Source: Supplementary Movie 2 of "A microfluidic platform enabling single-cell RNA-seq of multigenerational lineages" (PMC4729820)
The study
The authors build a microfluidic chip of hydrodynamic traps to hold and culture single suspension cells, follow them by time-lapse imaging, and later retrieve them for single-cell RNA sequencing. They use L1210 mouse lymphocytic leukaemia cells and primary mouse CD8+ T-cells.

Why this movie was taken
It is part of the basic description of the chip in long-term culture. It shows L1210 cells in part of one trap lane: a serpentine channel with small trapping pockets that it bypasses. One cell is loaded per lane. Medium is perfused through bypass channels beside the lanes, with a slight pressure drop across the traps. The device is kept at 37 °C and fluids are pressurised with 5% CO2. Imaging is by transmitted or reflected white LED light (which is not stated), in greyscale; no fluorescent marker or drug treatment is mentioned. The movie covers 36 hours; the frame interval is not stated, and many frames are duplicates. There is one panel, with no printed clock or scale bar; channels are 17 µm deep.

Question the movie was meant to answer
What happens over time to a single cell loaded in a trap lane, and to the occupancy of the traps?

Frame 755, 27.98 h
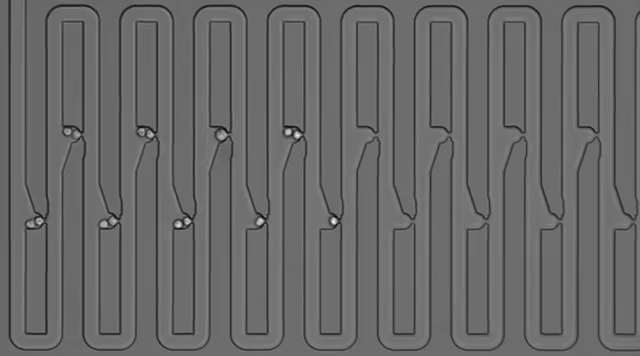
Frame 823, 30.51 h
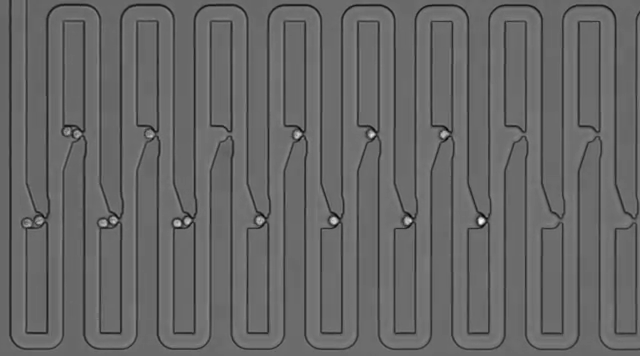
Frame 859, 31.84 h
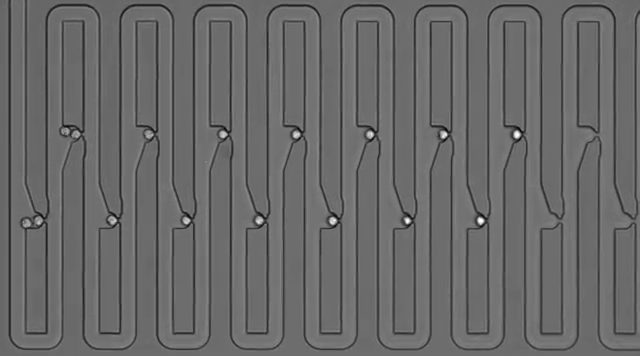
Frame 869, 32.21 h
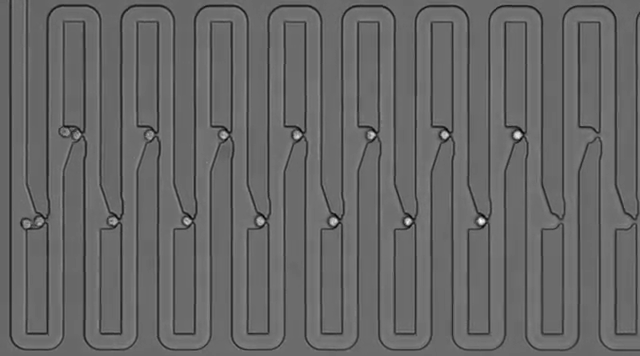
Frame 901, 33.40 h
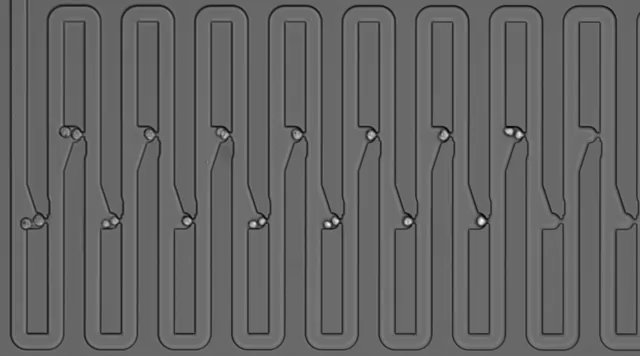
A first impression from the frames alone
A seated cell lifts off her gap while her sister hangs in the bypass, and a passing cell empties the pocket. Seen: the late sixth-pocket cell furrows by 28.43 h. By 28.87 h one daughter hangs nearly three cell diameters away and later drifts back, while the inner sister lifts off the gap from about 29.2 h. A cell from the fourth pocket touches the hanging one at 29.39 h, and by 29.47 h all three are gone. This is the only pocket in the movie seen to lose its seated cell and stand empty. Inference: a tether pulled by drag on the outer cell could exceed the force seating the inner one, and the collision could complete the release. A local pressure change could also lift the inner cell.

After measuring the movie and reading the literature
Held-together sister cells can empty a flow trap
In one of at least 29 divisions of trapped leukaemia cells, the outer daughter hung in the stream for half an hour and drifted back, her seated sister rose off the trap gap, and both left in a close three-cell file after a passing cell touched the outer one.

When a cell divides in this chip, one daughter stays sucked against the gap and the other sits in the pocket mouth until the stream takes her on. The movie ends with 30 cells, so at least 29 divisions occurred. At pocket 6 the routine failed once, and the first reader described it correctly.

Three things must come first. No strand between the sisters was seen, although a line of moderate contrast would have been detected. The sisters' frame-to-frame movements are not correlated. And the moment of departure falls between saved frames.

The cell furrowed at 28.43 h. By 28.87 h the outer daughter was nearly four cell diameters away, yet she hung there for over half an hour and, with one outward swing, came back toward the pocket. Her sister rose about a third of a diameter off the gap. Nine other seated cells moved by a pixel or less, though pocket 4's outer daughter left in the same minutes. That daughter touched the hanging cell at 29.39 h. In the next frame pocket 6 was empty and three cells were travelling in close file. No other pocket emptied, 1 of 17.

Pocket 1, at about 2 h, gives a second case, 2 of at least 29 divisions. A tailed outer daughter hung and came back, and the inner one shifted, then settled when the outer left. In 756 ordinary two-cell frames such a shift is almost absent.

A physical link between sisters, probably the late cytokinetic bridge, is the simplest account of the hanging and the joint departure. It is inferred. Wall sticking is less likely, because she returned and the pair left together.

Whether drag through the link lifted the inner cell is open. Lift is greatest when the sisters are close (rho -0.76 and -0.94), but both quantities simply drift with time, and differencing removes the relation. The paper's own flow simulation offers a plain reason for the pattern: with the gap open, the bypass slows, so a lifted inner cell would let the outer drift back. Link shortening is therefore possible but not shown. Collision as the trigger fits the order of events in a single case.

The paper does not report the event. Persistent bridges in suspended fibroblasts and bridges under tension are known. What is left is a small new case: joined sisters may defeat a trap, which matters for lineage order. Labels and a pressure log would settle the mechanism.

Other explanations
1. Lane-wide pressure change. For: no log; pocket 4's outer cell left in the same minutes. Against: nine other seated cells within 1 px, outer cells in pockets 1, 2, 3 and 5 within 1.5 px. Probability 0.1.
2. Outer cell stuck to the channel wall, not to her sister. For: she lies along the wall throughout; the frame-to-frame coupling test is negative. Against: she moves to and fro by 20 px and ends nearer the pocket; the inner leaves with her. Probability 0.12.
3. Local flow feedback: an opened gap draws flow from the bypass and lets the outer cell return without the link shortening. For: the paper's flow simulation. Against: does not alone hold the cell for 35 min or explain the first lift. As a contributor 0.5.
4. Inner daughter rounding or growing. For: lift trends with time; round dividing cells sit about 10 px out. Against: pocket 6 reaches 11.6 px and pocket 1 12.7 px, then 9.5 within two frames. As a contributor 0.2.
5. Outer cell shielding the pocket from seating flow. Against: 756 two-cell frames with almost no lift. As a contributor 0.05.
6. Passing cell alone dislodged both. Against: inner already lifted at 787 and not touched at 793; the last step is unseen. Probability 0.08.

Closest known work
Nearest: PMC5823655 (opened, passages): fibroblasts in suspension keep a bridge for hours, then break it by traction after re-plating. Same: persistent, stretchable link. Differs: crawling traction on a substrate, no flow.
PMC9730121 (opened, passages): review; bridges carry about 1.4 nN in HeLa cells and tension can delay the final cut. Differs: adherent cells.
PMC6534395 (opened, passages): L1210 cells through cytokinesis and abscission in a flow channel. Same: cell line. Differs: no stretch and return in the passages read.
PMC11011538, PMC7869423 (abstracts only): nanotubes between immune cells. PMC10393162 (abstract only): another lineage chip.
Left as new: one case of an apparently joined pair leaving a hydrodynamic trap under flow, and one similar pair that did not. Ten searches' worth of budget was not exhausted; the eight or so run found no such report.

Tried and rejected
Strand by subtraction with injected-line calibration: nothing consistent. Link shortening from the separation-lift correlation: fails after differencing and circular shifts. Lane-wide pressure jump: nine other seated cells still. Apparent empty runs at pockets 1, 2 and 4: missed dim cells. Large inner shifts at pockets 4, 5, 7, 12: cells at or near division. Second hang at pocket 1 (923-925): new division, not counted. Micrometres: the printed scale bar would make cells about 6 um, so cell diameters are used (inference).

